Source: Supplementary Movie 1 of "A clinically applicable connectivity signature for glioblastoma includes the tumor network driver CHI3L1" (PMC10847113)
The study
Glioblastoma cells extend long, thin protrusions called tumour microtubes (TMs), which can link them into networks. The authors look for gene expression that reflects how connected a tumour cell is, and compare it with other measures of connectivity, including calcium imaging.

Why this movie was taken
It is part of the calcium imaging of S24 cells, a patient-derived human glioblastoma line, grown in vitro as a monolayer on Matrigel in serum-free medium for 7 days. No drug treatment is mentioned. Cells were loaded with the calcium-sensitive dye Rhod-2AM (brighter when calcium rises; shown in a black-red-yellow colour scale) and imaged on a confocal microscope with a 20x objective at 37 °C. Single panel; the printed clock runs from 0 to 300 s. The methods give 1.52 s per scan. Dotted outlines mark cell bodies of TM-connected cell pairs, according to the matching figure legend; the white arrows are fixed annotations not explained for the movie. Scale bar probably 50 µm, as in that figure.

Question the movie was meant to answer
Does calcium change over time in the outlined cells and in the thin processes between cells, and if so, when and where?

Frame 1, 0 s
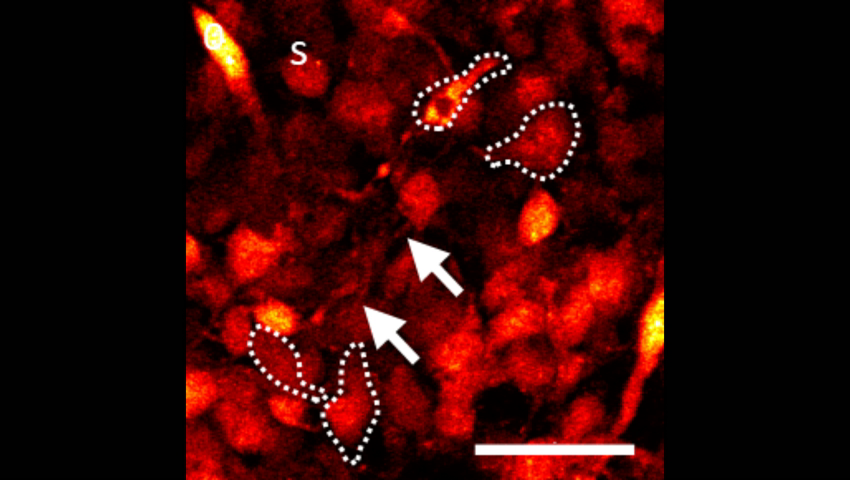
These are human glioblastoma cells in a crowded monolayer, some drawn out into thin processes consistent with tumour microtubes, the protrusions that can join cells into networks. In other glioma work, such cells keep cytosolic calcium low by pumping it out or into the endoplasmic reticulum. They raise it in transients through store release, often driven by IP3, and through entry across the plasma membrane. Gap junctions, largely connexin 43, can let calcium or IP3 pass between connected cells. The recording asks whether the outlined, TM-connected cells and the processes between cells show such transients, and in what order.

At the start the cells differ widely in Rhod-2 signal. One outlined cell is bright around a dark round spot, probably its nucleus or a vacuole, and extends a tapering process; a thin, beaded process lies near its other end. The other three outlined cells are dim, including the two whose outlines meet at a narrow neck. At the arrow tips, any processes barely rise above background. Several unmarked cells, including two elongated ones, are much brighter. Because Rhod-2 is not ratiometric, this may reflect calcium, dye loading, dye held in organelles or cell thickness; only change over time can reveal signalling.

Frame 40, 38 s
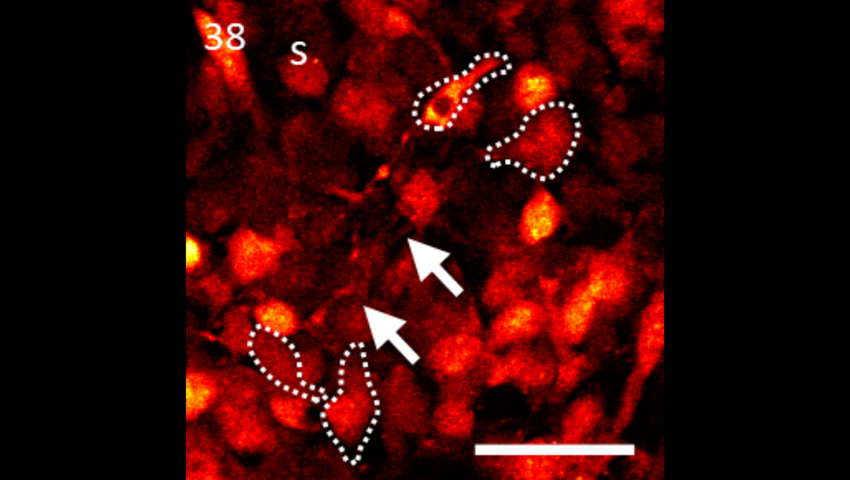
Two of the outlined glioblastoma cells already signal. The bright outlined cell fires two short transients, peaking at 8 and 14 s, through its body and tapering process, each largely over within about 4 s. The teardrop-shaped cell makes a smaller, slower rise from about 12 s to 20-22 s, then fades; the lower pair stays flat. Unmarked cells raise and lower calcium at different times. The two brightest elongated cells fade over roughly the first 20 s, consistent with pumping, and a few others brighten briefly around 16-22 s. The round cell between the bright cell's tip and the teardrop climbs to a peak near 34 s. Such mixed timing argues against simple bleaching.

A thin process also signals: its segment near the lower arrow brightens at 6-8 s, then the stretch leading toward the bright outlined cell at 10-12 s and its bead at 12-14 s. About 9 µm/s suggests a wave of regenerative store release. The bright cell's second transient follows at 14 s, so transfer into it is possible, but its first came before the wave could arrive, so it can also fire without it. A fainter signal leaves the same segment toward the teardrop at about 10 s, just before that cell's slow rise.

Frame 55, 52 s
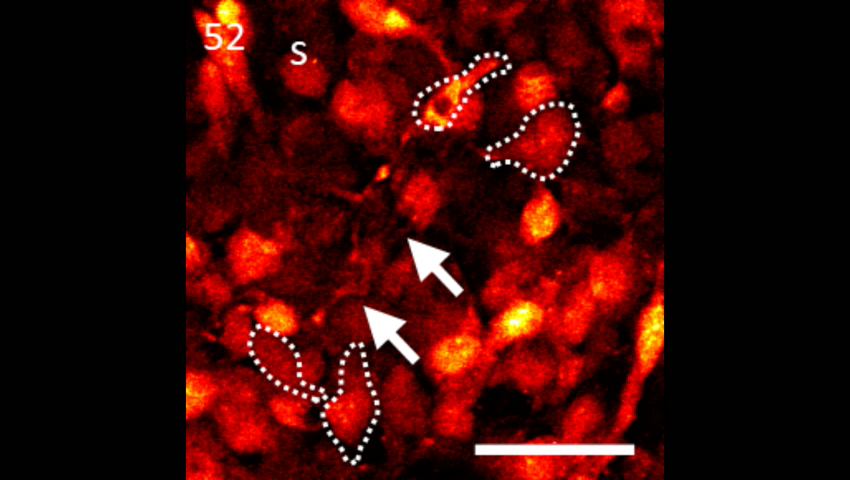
Several unmarked glioblastoma cells raise calcium within a few seconds of each other, while others recover. The upper cell, whose process runs toward the bright outlined cell, rises first, by 48 s, and its process brightens with it. By 50-52 s, two neighbouring cells apparently joined by a short bridge, the elongated cell at the far edge and cells at the opposite upper corner have also risen. The round cell between the bright cell's tip and the teardrop falls back, as do an elongated pair in the crowded region, so a global illumination change is unlikely.

The bridged pair's joint rise fits gap-junction passage of calcium or IP3, but released ATP or a shared trigger could also explain it. The distant cells rise too close together to trace a wave between them.

The bright outlined cell and the lower pair stay near their earlier levels. The teardrop cell and its tip look slightly brighter at 52 s, too little to call a transient. The beaded process shows no second wave.

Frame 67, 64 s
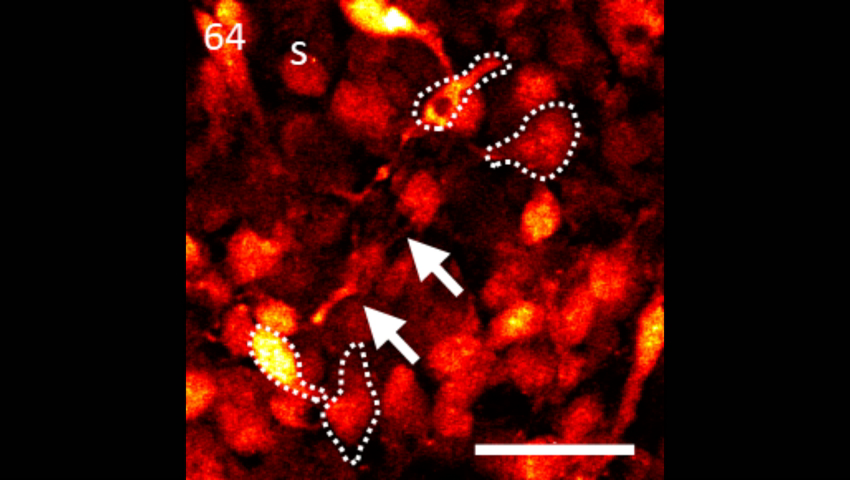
One of the outlined, TM-connected cells now fires. In the lower pair, the oval cell starts to rise at about 60 s and is bright throughout its body by 62 s, staying high at 64 s. A rise this fast fits regenerative store release, probably through IP3 receptors. Its partner across the narrow neck stays flat, so connection has not yet meant shared calcium: the junction may pass too little calcium or IP3 to trigger release there, or the delay may be longer.

The thin process near the lower arrow, which ends close to the oval cell, brightens again at 64 s, after that cell. Spread from the cell into the process is possible, but no continuous link is visible, and the process signalled at 6 s without it.

The bridged pair recovers over about 10 s after one member peaks at 54 s. The upper cell surges again by 64 s, with its process, while the bright outlined cell and the teardrop cell show no clear transient.

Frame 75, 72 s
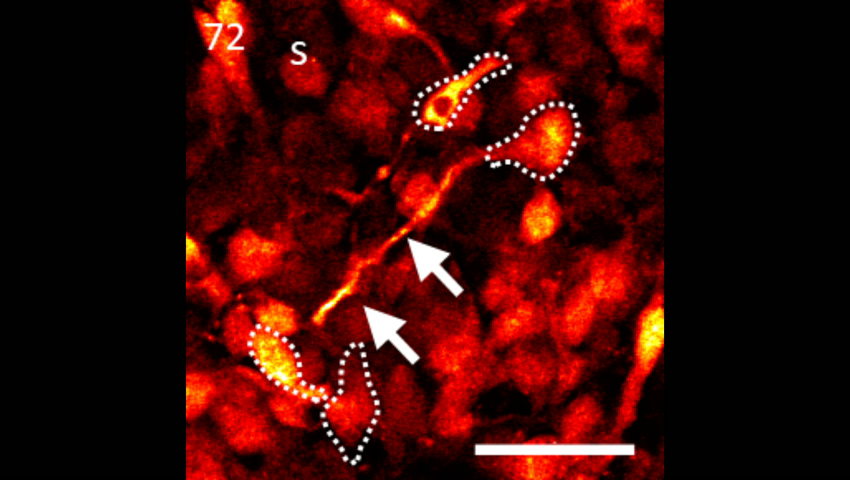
The teardrop-shaped outlined cell now fires strongly, after a calcium wave travels up a thin process to its body. The end nearest the oval cell, already bright at 64 s, intensifies. The front passes the upper arrow at about 66 s and reaches the teardrop's tip faintly by 68 s; the cell body rises at 70-72 s. At roughly 15-20 µm/s over almost 90 µm, this is too fast for buffered calcium diffusion alone and suggests regenerative release from ER along the microtube. The oval cell fired first, so a gap junction or released ATP could have started the wave, but a gap of several micrometres remains visible between them.

This path and the beaded stretch that signalled near 12 s diverge close to the lower arrow, so the lower segment may feed two routes; this time the beaded one stays quiet.

The bright outlined cell fires sharply at 70 s, about 6 s after the upper cell's surge reached its process, so their coupling remains possible. The oval cell dims while the spot at its neck brightens together with a thin curved process along its far side, so that spot may belong to a crossing process. The partner stays flat.

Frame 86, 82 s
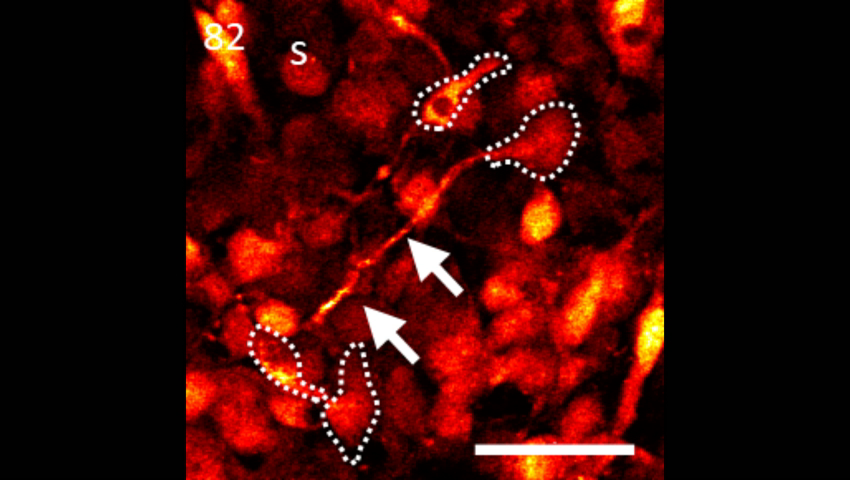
The two outlined cells at the ends of the wave's path are now clearing calcium, and cell bodies recover faster than the process. The teardrop cell falls steadily from about 74 s and is dim by 80-82 s, while the oval cell loses most of its signal by 76-78 s, keeping a bright strip on the side toward its neck. SERCA and plasma-membrane pumps probably drive this recovery. The thin process dims too, but its lower stretch stays bright at 82 s, although its high surface-to-volume ratio should favour fast extrusion. Continued release or entry there is possible, as is Rhod-2 reporting mitochondrial calcium, which could also explain the oval cell's strip.

The oval cell's partner stays flat through the whole transient, so no transfer across the neck is evident. The bright outlined cell is back at its baseline by 74-76 s, a recovery of only a few seconds.

Elsewhere, a corner cell fires at about 78 s, and an elongated cell in the crowded region rises from 76 s as a thin process leading away from it becomes visible. The round cell beside the teardrop stays high as the teardrop recovers, so their calcium is not tightly coupled.

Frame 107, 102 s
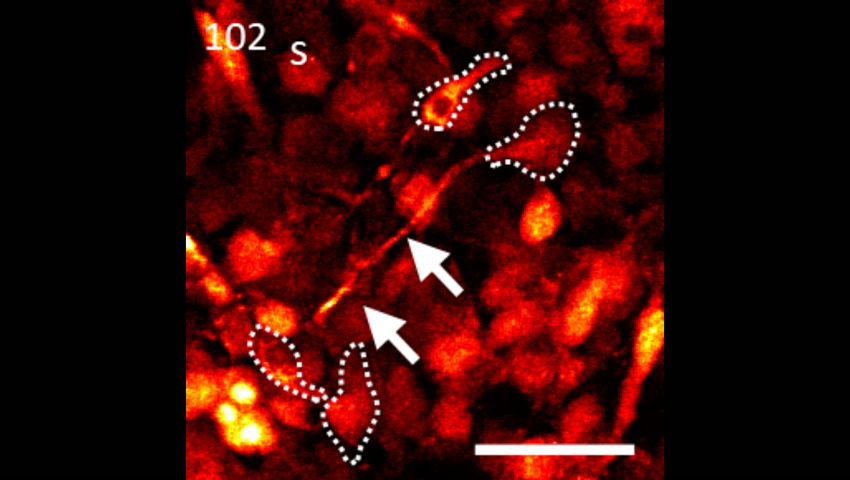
The outlined cells make no new transients while their unmarked neighbours keep firing. The small cell below the oval cell's neck spikes at about 84 s and largely recovers by 92 s, yet the oval cell's outlined partner beside it stays flat.

From about 92 s an elongated cell or process at the edge near the oval cell brightens, first at its far end and then inward by 98 s, a slow spread of a few micrometres per second. Between 98 and 102 s a lobed cell, or tight cluster, near the oval cell rises abruptly to the strongest signal nearby. This suggests a sudden release of stored calcium. Its intense round spots may be nuclei, vesicle-like compartments or separate cells. No visible link ties it to the edge process.

The teardrop cell and most of the thin process dim further, but the process's lower stretch stays bright about 30 s after the wave passed. Such persistence favours dye or calcium held in organelles, possibly mitochondria, although prolonged cytosolic elevation remains possible.

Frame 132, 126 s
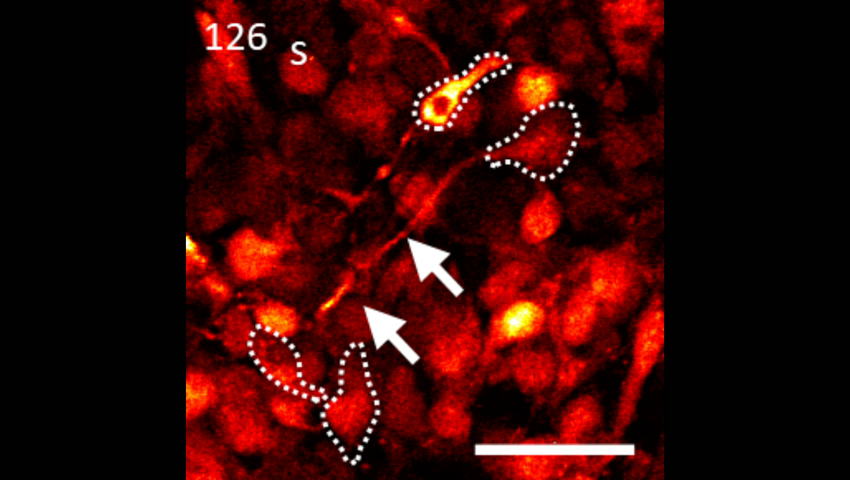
The outlined cell that was bright from the start fires again, 56 s after its last transient: between 124 and 126 s calcium jumps through its body and tapering process. The round cell just beyond its tapering tip starts earlier, from about 122 s, and peaks with it at 126 s. Gap-junction passage of IP3 or calcium, or released ATP, could link them, but coincidence remains possible. A short side branch near the bead also brightens from 120 to 124 s, ahead of the outlined cell, while the bead itself is still quiet, so no connected front reaches the cell. The upper cell's process shows no matching surge. The teardrop cell stays flat beside them.

In the crowded region, one cell spikes by 106 s and recovers by about 114 s, while its bridged neighbour peaks around 124 s. These two fired together near 54 s, so their bridge does not enforce co-firing.

The lobed cell or cluster recovers by about 110 s, and its spots fade with it, consistent with calcium clearance rather than fixed dye deposits. The edge process clears more slowly. The oval cell's partner remains silent, and the microtube's lower stretch stays bright.

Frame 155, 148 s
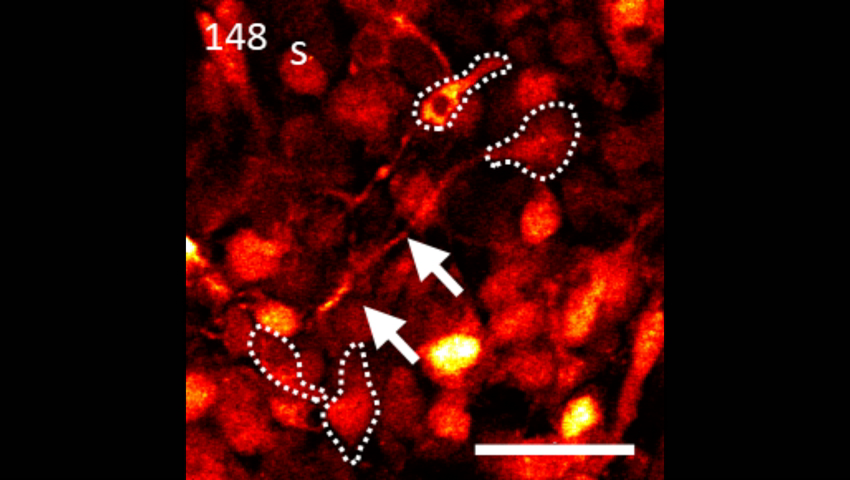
The outlined cell that fired at 126 s now clears its calcium, falling through 134-136 s alongside the round cell beyond its tip. The bead on the adjoining process peaks later, near 130 s, so the signal may have spread outward from the cell, though local release there is also possible. The teardrop cell and lower pair stay quiet, and the microtube dims further except in its lower stretch.

Among unmarked cells, activity appears in turn at separate sites. The far-edge elongated cell fires again at 134 s and recovers over several seconds. The upper corner cell rises at 140-144 s, while an elongated pair in the crowded region brightens gradually. Faint thin processes near the upper arrow become visible briefly around 134-144 s, probably carrying small calcium rises.

By 148 s, two cells about 45 µm apart rise abruptly, both already slightly brighter at 144 s, which fits regenerative store release. Cells between them stay flat, arguing against a wave through the intervening cell bodies; an unseen microtube link or coincidence remains possible.

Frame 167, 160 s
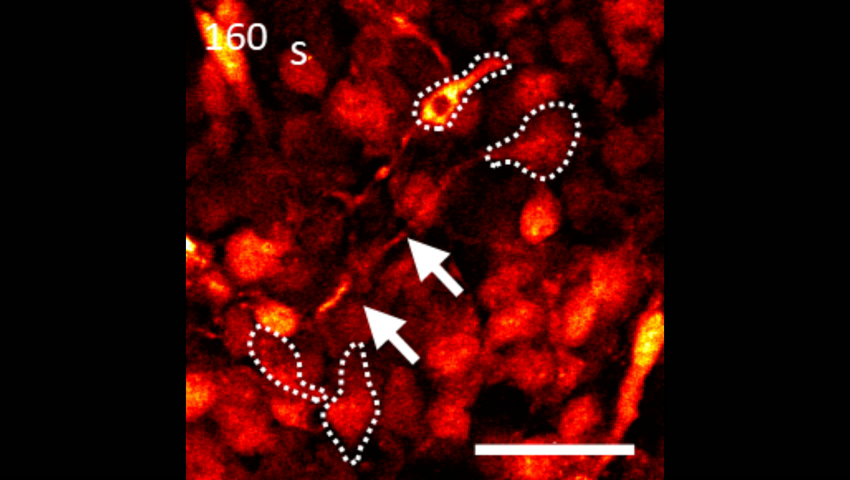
The bright outlined cell fires another full transient: calcium rises through its body and tapering process from 156 s, peaks at 158 s and is already falling at 160 s, 32 s after its previous peak. The round cell beyond its tip makes no matching surge, so their earlier co-firing does not repeat, and no wave leaves along a thin process. The other outlined cells stay quiet.

The two cells that fired together at 148 s now clear their calcium on separate schedules. The larger loses most of its signal by 154 s, the smaller not until about 158 s. Different pumping capacity or length of release could explain this, and each cell evidently controls its own recovery even if a common trigger started both. The round cell touching the larger one rises slightly around 152-156 s, then falls, possibly a weak response to its neighbour.

New transients begin in two elongated cells over 150 µm apart: one at the upper corner from about 154 s, the other along the edge of the crowded region from 156 s. In the latter, the body brightens first and its long process by 160 s, consistent with spread from body to process. Their distance makes a direct link unlikely.

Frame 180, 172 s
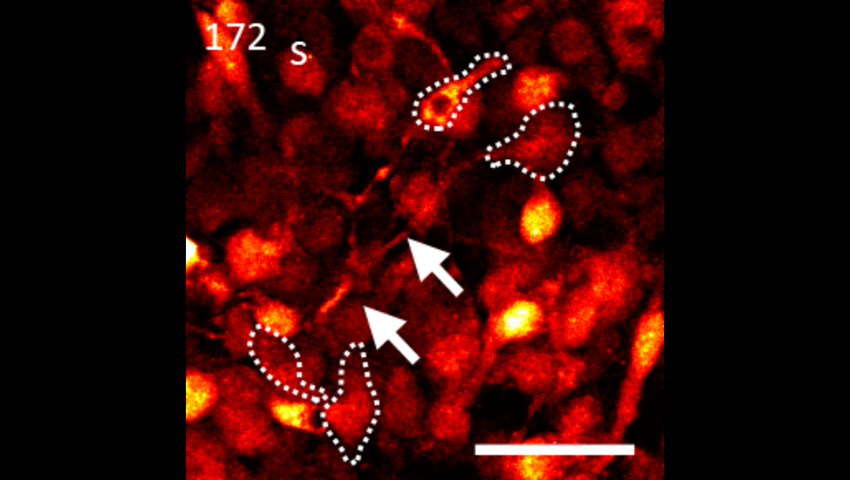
A faint calcium wave now appears to run along a very thin process, while the outlined cell bodies stay quiet or, in the bright one, slip back. The raised segment lies between the upper arrow and the crowded region at 168 s, beside the central round cell at 170 s, and nearer the bright outlined cell by 172 s. About 10 µm/s suggests regenerative store release. The same process brightened briefly near 116 and 134 s, so it is excitable again and again. A cell in the crowded region rises from about 164 s and surges at 168 s, but no continuous link identifies it as the source.

At 172 s a faint strand also appears between the beaded process and the microtube near the lower arrow, along the route that signalled at 12 s, which supports a connection there, though they could merely cross.

The small cell below the oval cell's neck fires again between 170 and 172 s, 88 s after its first spike, showing it can recover and re-fire; the oval cell's partner beside it again stays flat. The round cell beside the teardrop climbs gradually from 166 s, and the one beyond the bright cell's tip rises by 172 s without its earlier co-firing partner.

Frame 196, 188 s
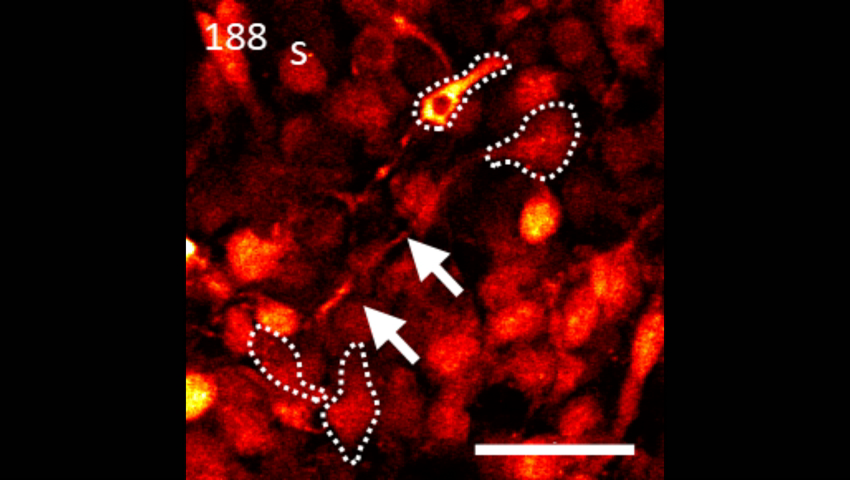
The outlined cell that was bright from the start fires again: after settling to its baseline by 184 s, it raises calcium through its body and tapering process by 188 s, 30 s after its previous peak. Its ER store therefore probably refills within half a minute, and IP3-driven release could start it again. The round cell beyond its tip clears calcium over these seconds, so the pair's earlier co-firing looks less like obligatory coupling. The teardrop cell and lower pair stay quiet.

The strand between the beaded process and the microtube fades by 180 s, while a short side branch near the bead brightens around 180-182 s. This suggests brief, local calcium rises in thin processes, though the strand may simply cross the microtube.

The small cell below the oval cell's neck recovers within about 8 s, as does the crowded-region cell. An edge cell about 30 µm from the small cell starts to rise just after it and peaks at 176-180 s, but the cells between stay flat, so no wave is evident. By 188 s, a dim round cell beside the oval cell begins to rise.

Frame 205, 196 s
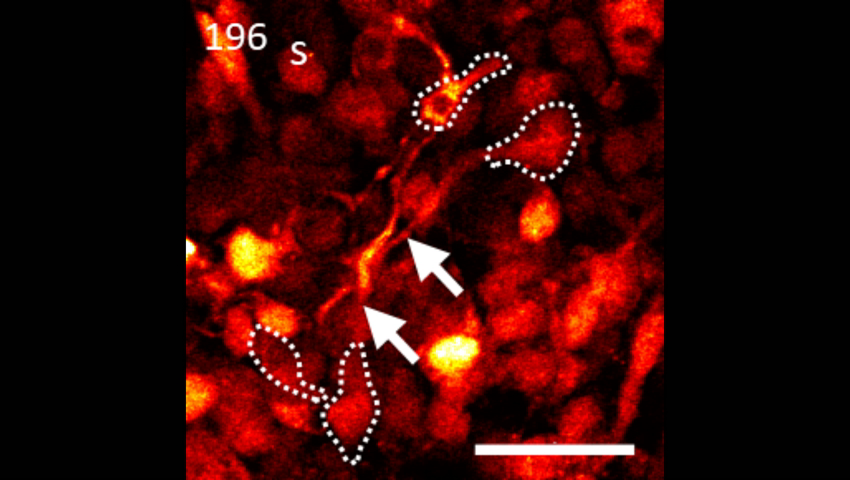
A calcium wave now runs along a second long, thin process. It starts at 190 s, 2 s after the bright outlined cell's peak, where that cell meets the end of the upper cell's process: that end brightens together with a faint stretch on the other side of the outlined cell. By 192 s the signal has passed the central round cell, and by 196 s it is strongest between the arrows and extends past the lower arrow toward the outlined partner of the oval cell. An advance of roughly 12 µm/s away from the bright cell suggests regenerative release along a microtube. The bright cell is a plausible source, but the upper cell's process could also continue past it as this microtube; its cell body stays quiet. The partner's body is only marginally brighter, so arrival is not yet clear.

This path suggests one connected pair is bright cell–partner and another teardrop–oval, so the partner's earlier silence beside the oval cell says little about microtube coupling. The first microtube also brightens at 196 s, but only from where the two run side by side toward the teardrop, so the signal may cross there.

Two unmarked cells, one near the edge and one in the crowded region, surge by 194-196 s without a visible link.

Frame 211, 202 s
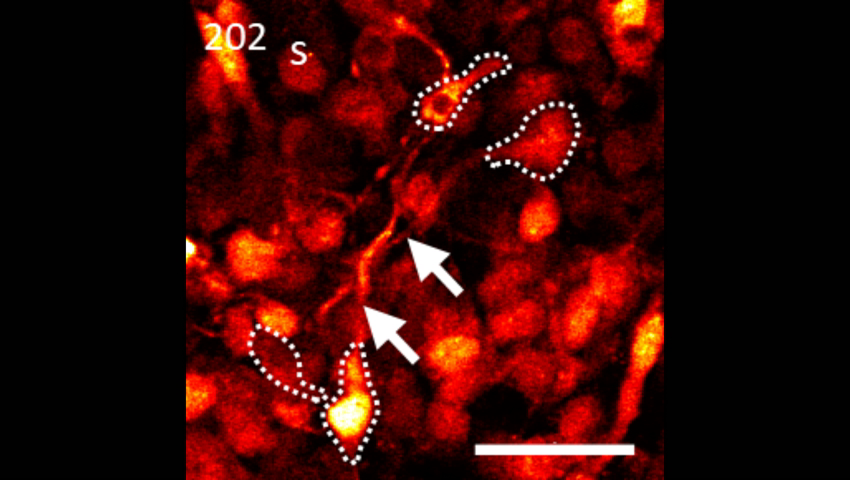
The oval cell's outlined partner now fires for the first time, as the calcium wave along the second microtube reaches it. The signal left the region of the bright outlined cell at 190 s; a continuous strand brightens below the lower arrow at 194-196 s, the partner's tapered end begins to rise at 196 s, and its body jumps by 198 s and is intense at 200-202 s. About 12 µm/s over roughly 100 µm is similar to the teardrop-oval wave, so regenerative ER release is again likely. The body climbs much more steeply than the taper, so a modest incoming calcium or IP3 signal may have triggered larger release there. The bright cell itself remains only a likely source.

The teardrop cell also rises, from 196 s to a peak near 202 s at about a third of its 72 s transient. The upper part of its own microtube brightened first, at 196 s, next to the second microtube, so one wave may have reached two outlined cells.

The oval cell stays flat so far, as the partner did when it fired. The microtube dims slowly. The two unmarked cells that surged recover, while a round cell near one of them rises by 202 s.

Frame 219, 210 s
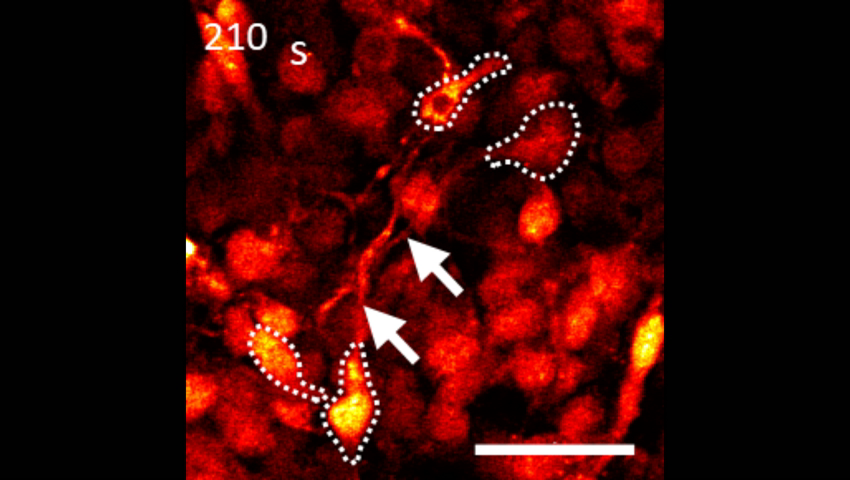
The oval outlined cell fires a second time about 150 s after its first transient: its body is still dim at 208 s and bright throughout at 210 s, so it has evidently recovered enough stored calcium for another rapid release. Its partner across the neck jumped about 12 s earlier, so a delayed signal between them is possible. Still, 12 s is long for a few micrometres, and the oval cell's first firing left that partner flat, so independent firing remains plausible. The teardrop cell is fading from its 202 s peak and the process stretch near the oval cell did not surge, so neither looks like the trigger.

The partner clears calcium slowly, still well above baseline at 210 s, while the second microtube dims. The central round cell beside that microtube rises modestly by 208-210 s. The round cell that rose by 202 s has largely recovered by 206 s, as has one crowded-region cell.

